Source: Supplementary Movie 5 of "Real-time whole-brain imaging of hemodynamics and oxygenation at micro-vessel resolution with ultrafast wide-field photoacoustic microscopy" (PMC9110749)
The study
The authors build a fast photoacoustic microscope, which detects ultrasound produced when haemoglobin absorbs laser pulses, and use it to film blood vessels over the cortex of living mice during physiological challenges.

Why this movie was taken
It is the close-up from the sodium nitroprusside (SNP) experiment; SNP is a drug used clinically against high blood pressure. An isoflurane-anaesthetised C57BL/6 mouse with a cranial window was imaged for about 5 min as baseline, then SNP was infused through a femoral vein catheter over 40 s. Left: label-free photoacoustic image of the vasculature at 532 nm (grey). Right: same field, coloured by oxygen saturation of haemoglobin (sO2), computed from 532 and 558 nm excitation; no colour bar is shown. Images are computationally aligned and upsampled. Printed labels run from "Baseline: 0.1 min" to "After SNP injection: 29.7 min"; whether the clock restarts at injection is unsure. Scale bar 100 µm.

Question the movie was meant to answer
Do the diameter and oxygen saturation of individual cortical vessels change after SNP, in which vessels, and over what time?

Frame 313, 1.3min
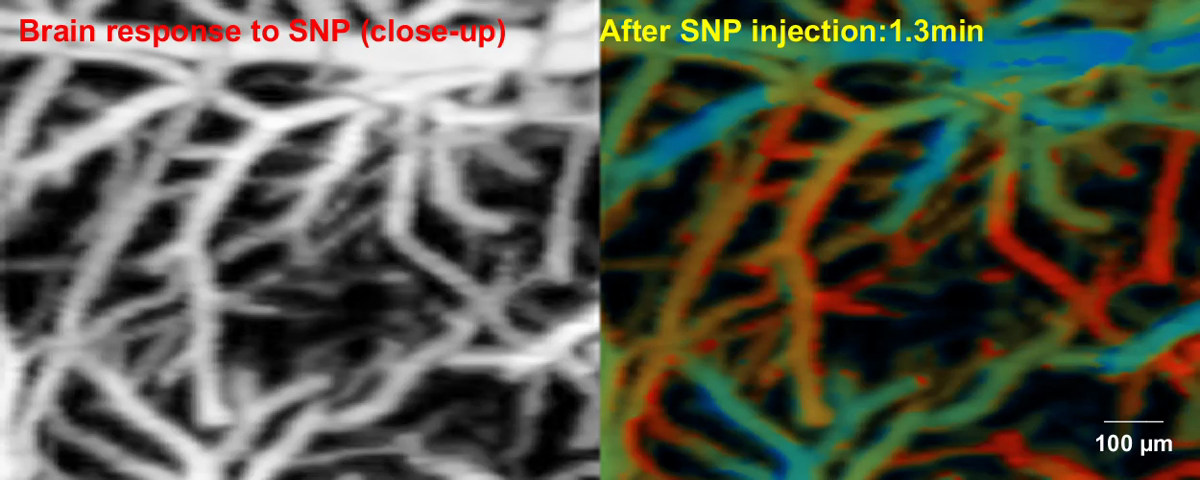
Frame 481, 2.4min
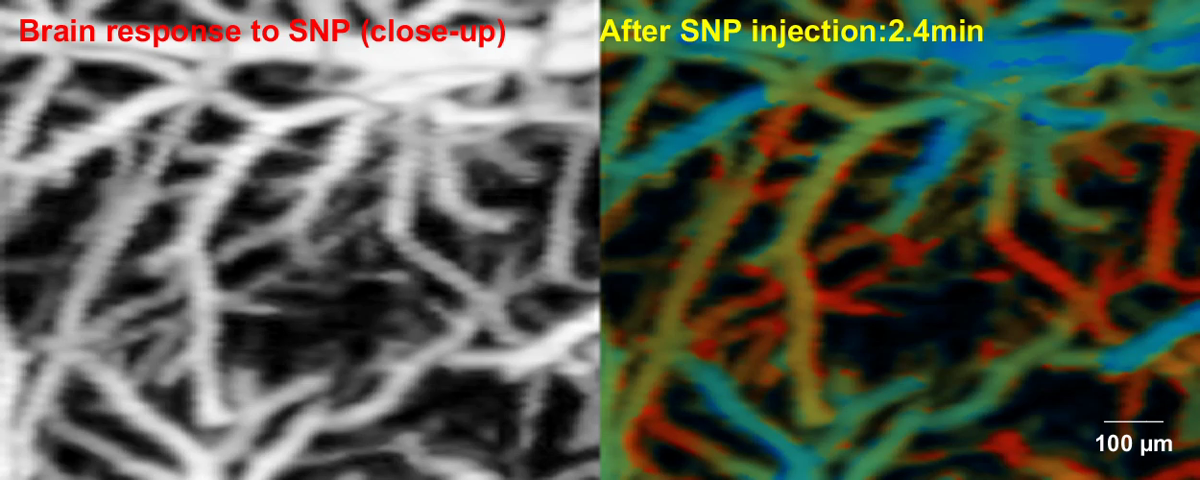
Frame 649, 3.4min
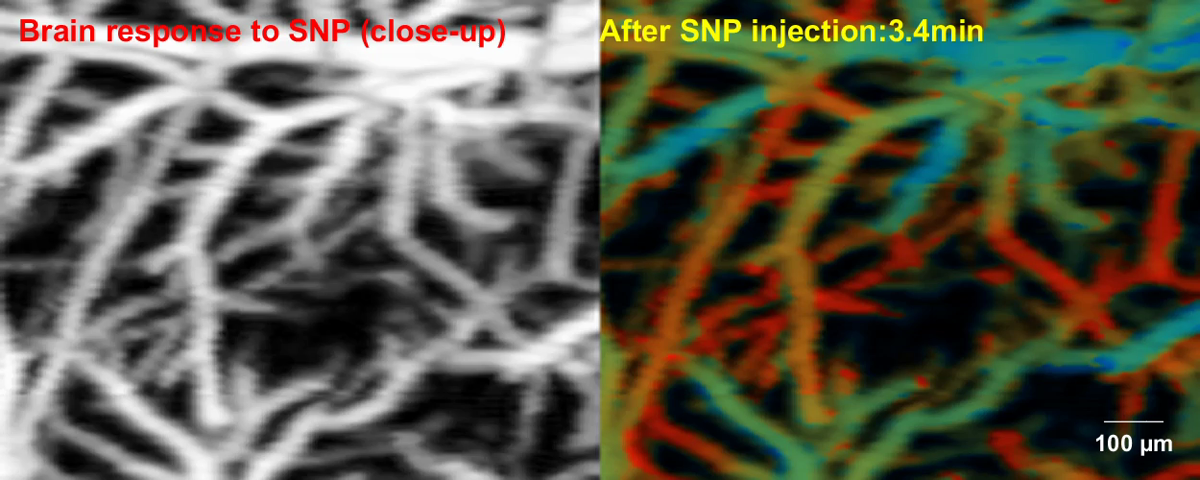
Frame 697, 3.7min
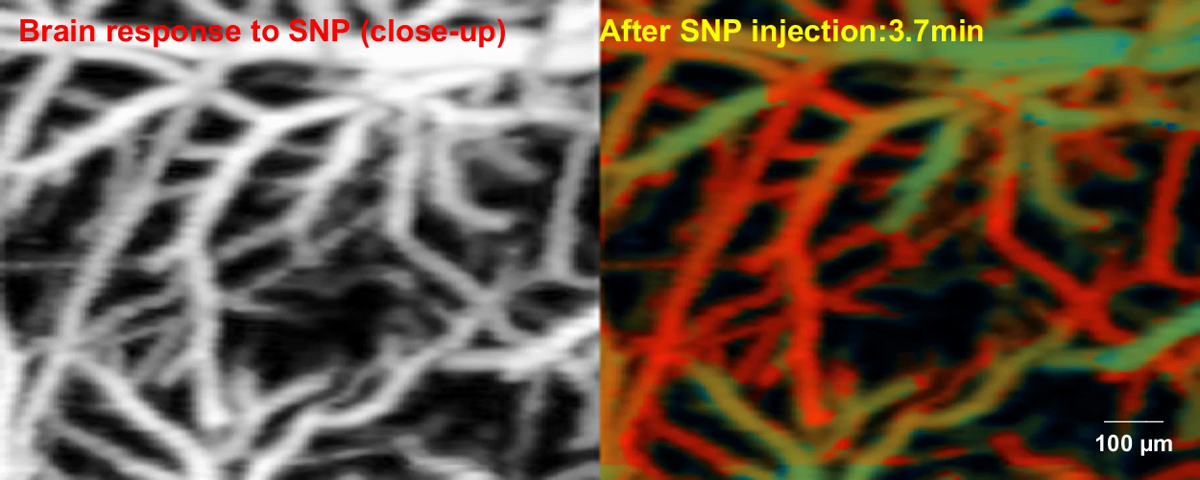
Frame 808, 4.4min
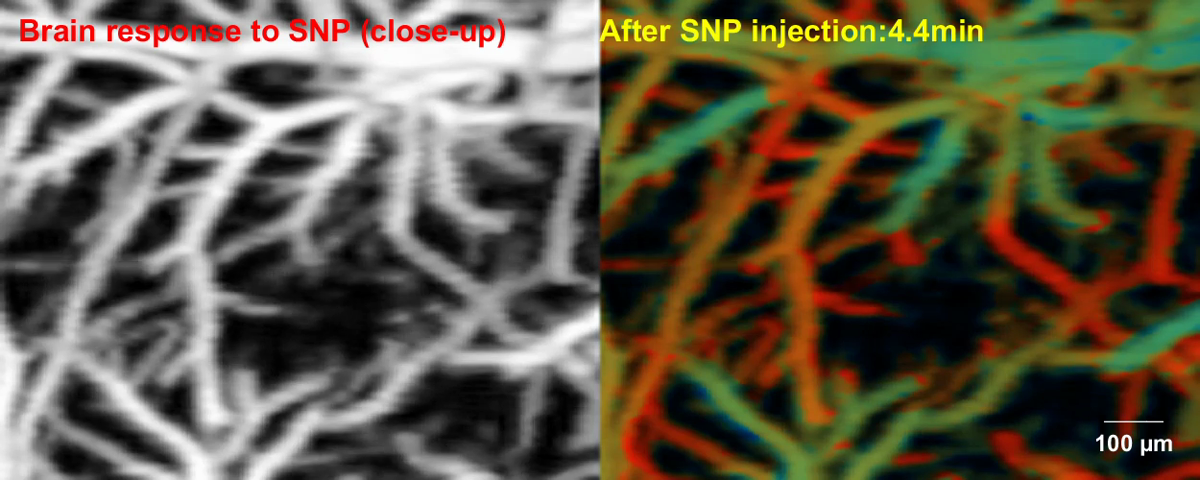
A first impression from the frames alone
Candidate arterioles do not fall equally in the deepest dip, which challenges either their identity or a simple arterial desaturation. Seen: at 2.7 and 3.1 min the oblique and curved vessels shift far toward low saturation, the curved one most, while the angular vessels across the gap move only part of the way and remain the best oxygenated of the larger vessels. Established: a fall in systemic arterial oxygen reaches all pial arterioles nearly together. Inference: the oblique and curved vessels may be well-oxygenated veins with more reserve, or slower arterioles losing oxygen through their walls. Clipping at the top of the scale could also hide part of the angular vessels' fall. If they are veins, the 'arteriolar' second phase needs reinterpreting.

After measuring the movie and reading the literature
Uneven vessel oxygen falls, with clipped starting colours
In one mouse, one well-oxygenated vessel segment changed colour less than four neighbouring candidate segments during each of three drug-induced oxygen dips, but its starting value is cut off by the colour scale and blood flow direction is not visible, so the movie cannot say which vessels are arteries or why they differ.

Untested or failed first. Nothing here shows flow direction or raw saturation, so vessel identity cannot be settled. An argument that the oblique vessel is arterial, from the large trunk it seems to leave, failed when tested: the trunk recovers only 0.45 and 0.42 of its fall in the two mid-dip rebounds, as a vein does. There is one animal.

What is seen: the lower limb of the angular vessel stays highest of the larger vessels in 3 of 3 dip bouts. Its gap from the curved vessel exceeds the drug-free 95th percentile in 33 of 33 dip frames, from the oblique in 29, from the upper angular limb in 29 and from an equally red, equally bright vertical vessel in 23. These comparisons use unclipped medians, so clipping is not the whole story; frames within a bout are not independent. The scale between colour and saturation is unknown.

What weakens it: at baseline 68% of the lower angular pixels sit at the ceiling, so its fall is only a lower bound. The same vessel order appears in drug-free flicker at frame 37. Dim vessels read redder overall, though the size of the fall hardly depends on brightness. The upper limb of the same visible vessel falls like its neighbours, so the first reader's 'angular vessels' are not one group.

The dip is interrupted by two rebounds. Angular and right vertical segments recover almost fully in both, the curved vessel by 0.65-0.88, the oblique by 0.98 and then 0.24, seven presumed veins by 0.02-0.49. This leans the curved vessel towards arterial and leaves the oblique mixed. It is a hint, not identification.

Does an unequal fall argue against simple arterial desaturation? In hypoxia, where arterial desaturation is certain, one thin branch stayed above its presumed parent beyond its usual offset in 2 of 3 onsets; a second branch showed no excess. So unequal display is possible in a plain arterial fall, but the control does not show it to be general.

The paper plots artery and vein averages, assigned by an sO2 threshold of 0.65, and discloses a possible 13% error in the second-wavelength signal. Mid-coloured vessels are thus sorted by the quantity under test. That is a caution, not a demonstrated error. Supplementary Fig. 7 could be read only as a caption. Regional vessel differences in hypoxia are known in retina, gradients along cortical microvessels in photoacoustic work.

Verdict: a real difference in the displayed ratio in one animal, with cause and vessel identity untested. The first reader's caution about clipping holds; the suggestion of veins is open, more for the oblique than I first judged.

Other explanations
1. Some candidates are well-oxygenated veins (oblique about 35%, curved about 30%). For oblique: it recovers only 0.24 in the second rebound, within the venous range, and its presumed trunk behaves like the hook vein. Against: 0.98 in the first rebound. For curved: its upper end runs into a venous confluence, index falling from 0.83 to about 0.55 along it. Against: it recovers 0.65-0.88 in both rebounds, above all seven presumed veins (0.02-0.49), although those with floored colours have an understated recovery ratio baseline.
2. Arterioles losing oxygen through their walls at low flow (about 15% as main cause). For: divergence exceeds the non-drug offsets in all bouts. Against: no flow or path length; full recovery within seconds of label time.
3. Purely instrumental, ratio flicker or pulse-pair heating (about 20%). For: drug-free flicker; paper admits up to 13% error in the second wavelength. Against: gaps leave the non-drug range; veins do not follow the rebounds; blood pressure and tissue oxygen fell by independent measurement (caption only).
4. The 'angular' vessel is two overlapping vessels (about 35%, compatible with the main explanation). For: brightness falls 215 to 156 and index rises at the bend. Against: the gradient begins before the bend at constant brightness, and both limbs recover fully in the rebounds.
5. Regional perfusion differences: not testable.

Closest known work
Nearest opened: PMC9110749 itself (opened), same experiment and field; reports unequal artery-versus-vein falls. Left as new: only that, in 3 of 3 bouts of one animal, one candidate segment departs from four other candidate segments by more than its drug-free offset.
PMC12173086 (opened, abstract and parts of methods): human retina in 12.5% oxygen; regional vessels differ in their saturation response, but the clear exception is venous (peripheral venules did not fall). Differs in tissue, species, stimulus.
PMC7289453 (opened, passages): 532/558 nm photoacoustic microscopy in mouse cortex with pulse-energy correction; microvessel sO2 falls about 15% per 100 micrometres along the vessel, and dip size differs by vessel class. No nitroprusside.
PMC11778705 (title and abstract only): intrathecal nitroprusside in pigs, pial vessels and tissue oxygen.
No paper with nitroprusside and arteriole-by-arteriole saturation came up; the searches cover openly licensed titles and abstracts only.

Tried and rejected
- Identity of the oblique vessel from its trunk: rejected; the trunk behaves like a vein in the rebounds (0.45, 0.42).
- Hypoxia as a general precedent for unequal arterial falls: narrowed to 1 of 2 branches, 2 of 3 onsets.
- Hypoxia as proof that all arterial segments fall equally: also not so, because of that one thin branch.
- Statement that all candidates return near baseline in both rebounds: withdrawn; oblique and the side branch do so only in the first.
- Jet-colour inversion: mid-scale gap, fit error up to 0.15; replaced by empirical palette.
- Drift or repeated frames: none found.
- Brightness bias as sole cause: strong for absolute index, not for the fall (0.13).
- Clipping as sole cause: fails between frame 37 and the dip, and in unclipped gaps.
- Not possible: flow direction, red-cell tracking, raw sO2, image of Supplementary Fig. 7.

